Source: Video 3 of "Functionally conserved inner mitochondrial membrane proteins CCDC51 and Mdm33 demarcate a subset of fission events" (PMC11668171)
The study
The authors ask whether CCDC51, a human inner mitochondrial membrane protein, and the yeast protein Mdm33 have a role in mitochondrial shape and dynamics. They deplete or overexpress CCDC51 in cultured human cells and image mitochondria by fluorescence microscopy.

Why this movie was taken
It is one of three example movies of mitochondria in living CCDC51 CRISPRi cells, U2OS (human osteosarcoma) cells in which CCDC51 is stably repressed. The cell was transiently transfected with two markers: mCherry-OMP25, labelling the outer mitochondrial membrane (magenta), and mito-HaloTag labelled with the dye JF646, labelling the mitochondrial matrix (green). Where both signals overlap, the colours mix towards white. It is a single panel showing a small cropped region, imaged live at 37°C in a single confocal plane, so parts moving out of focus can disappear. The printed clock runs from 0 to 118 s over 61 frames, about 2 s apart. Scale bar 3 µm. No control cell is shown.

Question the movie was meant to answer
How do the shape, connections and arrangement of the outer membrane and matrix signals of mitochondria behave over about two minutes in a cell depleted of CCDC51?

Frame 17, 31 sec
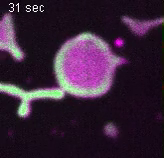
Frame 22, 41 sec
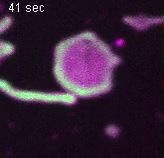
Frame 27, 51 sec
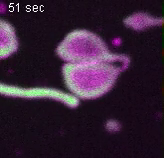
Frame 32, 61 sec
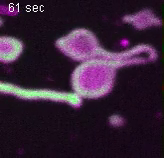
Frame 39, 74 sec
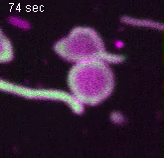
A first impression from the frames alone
A wide dark eye leads the cut, possibly an unlabelled organelle or cargo. Seen: at 49 s the cleft is widest and darkest at its inner end while the lips nearer the flank lie close together. From 51 to 61 s a dark eye stays at the leading tip of the hairpin while the strands behind come close together. Inference: an unlabelled body, such as a lysosome or endosome moved by a motor, could wedge through the sheet and carry its rim outward. The main alternative is purely mechanical, because a bent elastic tube naturally forms a teardrop loop at its tip.

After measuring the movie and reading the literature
A steady dark gap leads a mitochondrion's splitting
In the one filmed case of a flat mitochondrion splitting, an open gap leads the cut and then sits at the tip of a drawn-out loop, but its shape fits a simply bent membrane tube as well as a tube stretched round a hidden object.

What could not be tested comes first. A hidden organelle needs a lysosome, endosome or ER marker, or a cytosol dye, and none was imaged. The one shape test possible came out neutral: a bent elastic tube and a tube stretched round a peg fit the loop equally well (rms 16.2 against 16.1, 19.9 against 19.8 and 24.1 against 24.2 in frames 29, 30 and 32). An earlier fit that favoured the peg used a crude alternative and should be set aside.

What is seen is one event in one CCDC51-depleted cell. A flat mitochondrion is cut from its left side. At 49 s the cleft is darkest near its inner end, where red falls to about 50, while the lips behind read about 140. From 51 to 61 s, six of six frames have a closed dark eye near the tip of a hairpin drawn from the opposite rim. The eye shifts about 1.2 µm in the first two seconds, then 0.25 µm/s, then nearly stalls. That it is the same gap in frames 26 and 27 is inferred, because it jumps more than its own length. The widest strand separation stays at 0.49-0.51 µm as the tip advances about 0.6 µm, although area at half level varies by about 40%. Constant width does not prove a body, since an elastic loop can keep its size. At its widest the eye is as dark as two blurred strands over background would make it.

I favour a membrane-and-motor account, about 55%. A tether stood at this spot before the cut, and a thin tube re-extended along nearly the same line at frame 40, so an outward pull needs no cargo. Against it, the gap advances from the left before the right rim moves, and the apex is smooth. A moving body (about 25%) would explain both, but no left indentation precedes it and nothing is seen to leave. Motor, track and body are all inferred.

Videos 1 and 2 contain no sheet cut, so the count is one event in three movies. The paper prints this event in Fig. S1E, including the open hairpin tip, simply as fission of a lamellar mitochondrion; the passages read do not mention the eye. The nearest opened work shows that pulled mitochondrial tubules break and that tension closes mitochondrial rings (PMC10998583), and that moving bacteria trigger fission (PMC5679753). What remains new is a description of one leading gap, of modest interest.

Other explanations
(1) Unlabelled organelle or cargo wedging through: about 25%. Counter-evidence first: the fair shape test does not favour it; no left-flank indentation in frame 25; nothing labelled in the eye at its widest; no body seen leaving after frame 33, though an unlabelled one would be invisible. For: one left-to-right path at up to 0.6 µm/s, ending in the far rim being carried out, and a near-constant separation of 0.49-0.51 µm. Constancy does not discriminate, because a relaxed elastic loop can also keep its size. My earlier fit favoured a peg (rms 1.5-1.7 against 2.6-3.1 px), but used a crude racket and is superseded by a check. (2) ER tubule or filament crossing and cutting the sheet: about 17%. For: ER tubules run across lamellae in Fig. S1D. Against: a thin tubule need not hold a gap this wide; no ER marker here. (3) Focus or display artefact: about 3%. Against: seen in both channels and in seven consecutive frames.

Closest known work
Nearest opened: PMC10998583 (passages). Same: a tubule is pulled out and breaks; force comes from motors or other moving organelles; tension closes donut mitochondria. Differs: no cut across a sheet, no leading gap in the passages read. PMC5679753 (passages opened): bacteria moving at up to 0.5 µm/s push mitochondrial tubules and trigger fission. Differs: visible bodies, tubules, fission one to five minutes later. PMC7478960 (passages opened): KIF5B-driven tubulation; single tubules, no hairpin in the passages read. PMC11668171 (opened): the same event as stills, gap not described. PMC9314359 and PMC8429648 (abstract only): lysosome contacts at division sites, not wedging. Left as new: only the description of the gap leading the cut and sitting in the loop tip, in one event.

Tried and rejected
Loop shape as evidence for a body: rejected after a fairer image-rendered fit gave equal errors, replacing the peg-favouring fit of a check. Neither model fits fully (rms 16-24 grey levels). Dim labelled contents: not supported, with the frame 27 exception noted. The magenta OMM-only spot as wedge: rejected, it stays near x 116-124, y 41-42 in frames 26-32, outside cleft and loop. The dark patch in the sheet as source of the eye: disfavoured, it lies near (87,42) in frames 24-25 and a dark patch persists in the upper lobe. Faint body leaving after the break: none seen. Duplicate frames: none. Lower green/red at the apex (0.42-0.56 against 0.57-0.67 at the base): not used, since channel lag and blur confound it.

